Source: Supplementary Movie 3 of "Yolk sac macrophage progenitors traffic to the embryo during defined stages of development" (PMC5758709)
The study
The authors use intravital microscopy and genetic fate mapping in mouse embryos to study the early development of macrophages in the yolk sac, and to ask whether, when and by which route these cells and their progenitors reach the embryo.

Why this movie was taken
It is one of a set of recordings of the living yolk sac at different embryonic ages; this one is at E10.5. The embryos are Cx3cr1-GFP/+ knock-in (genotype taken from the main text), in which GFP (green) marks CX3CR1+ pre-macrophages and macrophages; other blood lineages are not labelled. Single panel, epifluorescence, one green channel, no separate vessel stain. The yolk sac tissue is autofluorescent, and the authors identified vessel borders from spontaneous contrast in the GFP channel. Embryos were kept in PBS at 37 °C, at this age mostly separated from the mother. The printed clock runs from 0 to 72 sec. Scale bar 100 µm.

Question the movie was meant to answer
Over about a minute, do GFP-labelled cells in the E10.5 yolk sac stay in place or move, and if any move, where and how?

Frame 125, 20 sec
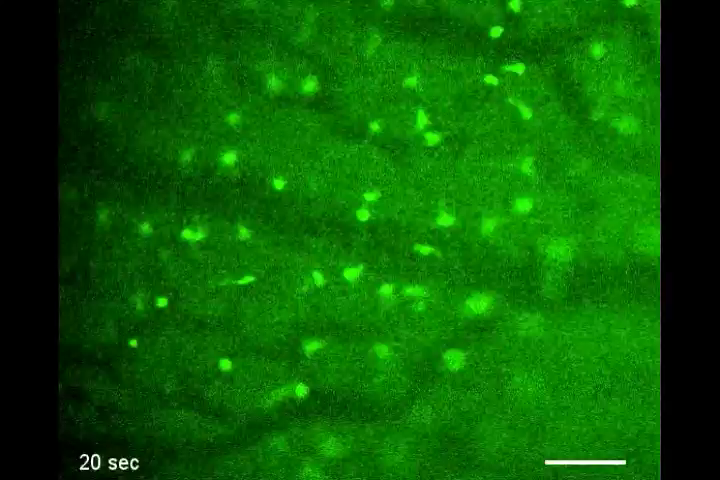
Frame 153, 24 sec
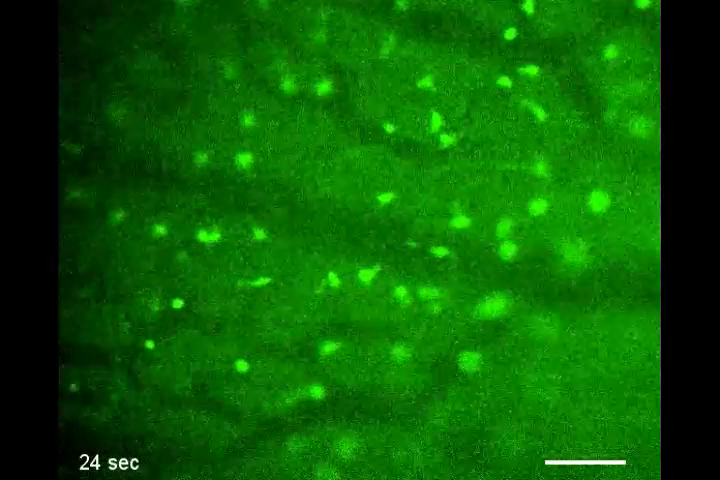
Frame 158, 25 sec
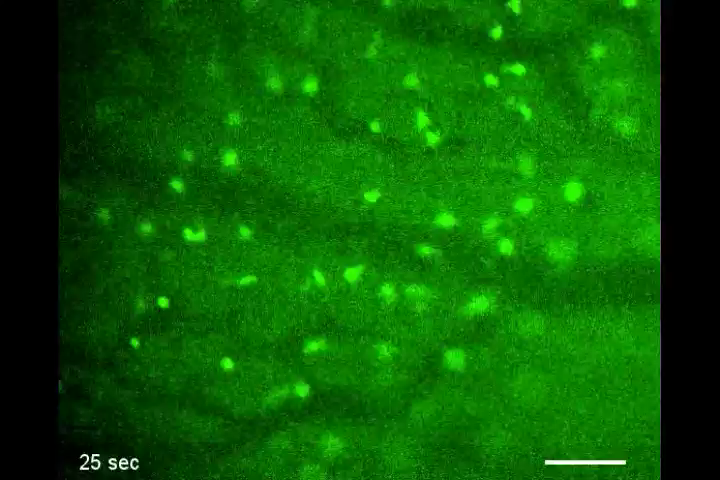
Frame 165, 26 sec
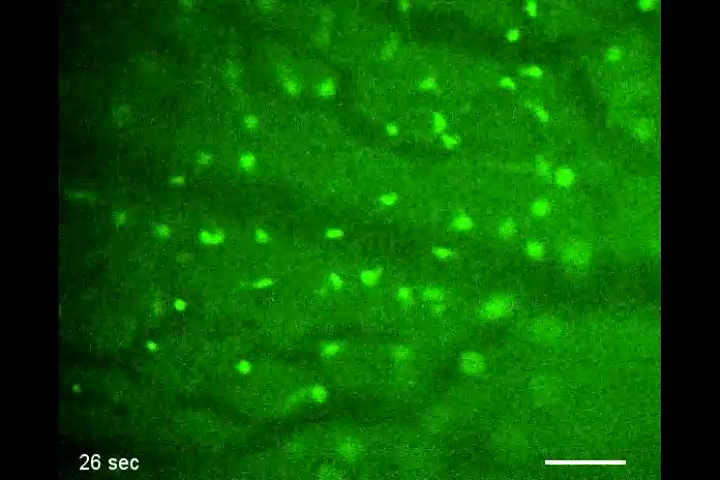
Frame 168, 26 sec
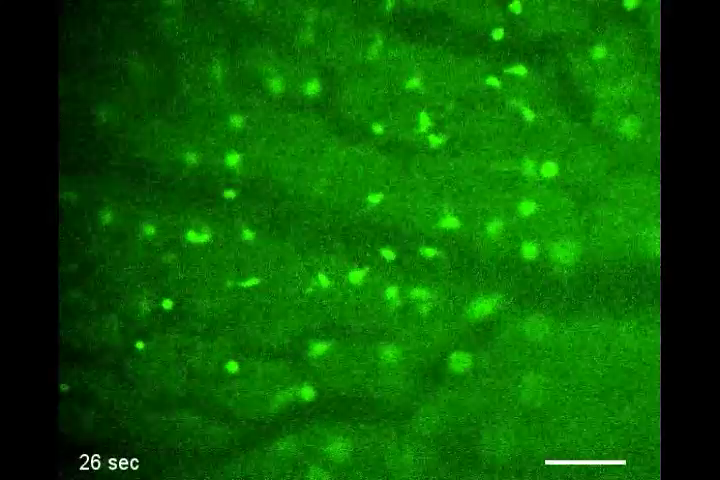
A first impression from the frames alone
Two circulating Cx3cr1-GFP cells leave the main stream, enter the same side channel and stop there until the movie ends. Seen: two round, process-free cells travel along the band edge, are followed past the branch mouth, and come to rest one behind the other at about 31 and 35 sec. Neither position held a cell before about 21 sec. About eighteen other travellers in the same movie are not seen to stop. Established: capture of circulating progenitors or macrophages by a vessel wall is a required step in colonising tissue, but it is rarely caught live in the embryo. Inference: blood-borne pre-macrophages may be recaptured by the yolk sac itself and not only exported to the embryo. Mechanical trapping at a narrowing, or near-stagnant blood, would look the same here.

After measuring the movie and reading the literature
Two drifting macrophage precursors settle in a side vessel
In one living mouse yolk sac, two labelled precursor macrophages turn off the main vessel's edge into a small side vessel and almost stop there for the rest of the recording; whether they stick to the wall or sit in slack blood cannot be told.

The tests that would decide why these cells stop, a plasma tracer, an endothelial label, adhesion blockade and a longer recording, cannot be run on this file. The one flow test I could run, texture of unlabelled blood, failed even in the main vessel. What follows is therefore a firm observation with an open cause.

Two round GFP-positive cells leave the main stream of one E10.5 yolk sac vessel, enter one side channel and nearly stop. After alignment on wall cells, late minus early frames show only two new resting cells in the field, exactly there. Both were followed into place; the weakest stretch is the second cell crossing a blurred wall cell.

The first runs along the vessel's upper edge at up to 94 µm/s, turns at 22.5 s, winds round an S-shaped path and parks at about 31 s. The second is slow already in the main vessel, about 16 µm/s beside a core at 109-144 µm/s, turns at about 29 s and parks at about 35 s. "Stop" is too strong: over the last 36 s they shift 15 and 12 µm against under 1 µm for nearby sharp wall cells, and the first backs up.

Wall contact is suggested by one cell of two, whose speed falls in the paper's rolling class, and by its further 31 µm advance after the first had parked. Slack blood in a bridging channel is suggested by the slowing of both after the turn, the creep of both, the reversal of one, and a third edge-line cell that passed the mouth at about 97 µm/s. Fig. 1h draws the channel joined to the upper network, which allows balanced flow or an extra outlet. I put the two at 45% and 42%. A plug is less likely: the cells rest 50 µm apart and stay round.

The exact event was seen in 0 of 5 other movies. A related single-cell hold occurs in 1 of 3 that could be tested: Movie 13, over 30 s while others move nearby, though that cell was already slow when first followed.

The source paper states that pre-macrophages roll and occasionally re-adhere transiently to yolk sac vessels, citing Movie 2, meaning unknown. It does not mention these two cells in what I read. Fetal intravital work reports adherent leukocytes, partly from surgery, and weak adhesion in early yolk sac vessels. What remains is one more example of a known kind. Recapture by the yolk sac is not excluded, but nothing here tests it.

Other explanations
1. Near-stagnant or balanced flow in a bridging channel, no adhesion (about 42%). For: deceleration after the turn (2 of 2 cells), late creep (2 of 2), reversal (1 of 2), and an edge-line cell at 39 s that did not turn in (1 of 3). Against: cell 2 advanced about 31 µm after cell 1 parked; cell 2 was slow before the turn. Texture test uninformative: it did not register flow in the main vessel either.
2. Mechanical plug at a narrowing (about 10%). For: they rest one behind the other. Against: about 50 µm apart, round, and cell 1 backs up.
3. Artefact of drift, focus, splicing or a fixed cell coming into focus (about 3%). Both were followed into place and sharp neighbours hold still; the weakest link is cell 2 crossing the blurred wall cell.
4. Functional recapture by the yolk sac: a subset of adhesion, about 7% overall. Cell origin unknown; no lasting capture, release or extravasation recorded.

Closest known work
Nearest: PMC5758709 (opened; source): rolling and transient re-adhesion of the same cells in E10.5 yolk sac. What is left as new: two cells arriving with the main stream, entering one side branch and staying about 38-41 s until the end; that is an extra example, not a new behaviour.
PMC7858264 (opened at passages): fetal intravital guide; rolling, adherent and crawling neutrophils in yolk sac vessels, and surgery alone causes some rolling and adherent leukocytes. Differs: neutrophils; no side-branch pre-macrophages in passages read.
PMC5078115 (opened at passages): early yolk sac vessels show little neutrophil rolling and adhesion and low selectins, ICAM-1 and VCAM-1; this speaks against strong adhesion here. Differs: neutrophils.
PMC8651297 (abstract only): zebrafish microglial precursors use hyaloid vessels as a path.
PMC4138559 (abstract only): flow and vessel remodelling in mouse yolk sac.

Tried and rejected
First automatic tracker merged cell 1 onto cell 2 (discarded); replaced by seeded centroid tracking checked on the montage. Mouth scatter plot mostly noise, not used. Texture test for unlabelled blood: no power. New-spot detector on Movies 2 and 9: swamped by drift and focus. "Motionless": rejected, they creep. Shared pulsation of the parked cells: correlation 0.33 in x and y, and cell 1 against a wall cell gave 0.32 in y, so not decisive. Literature searches in checks gave nothing closer.

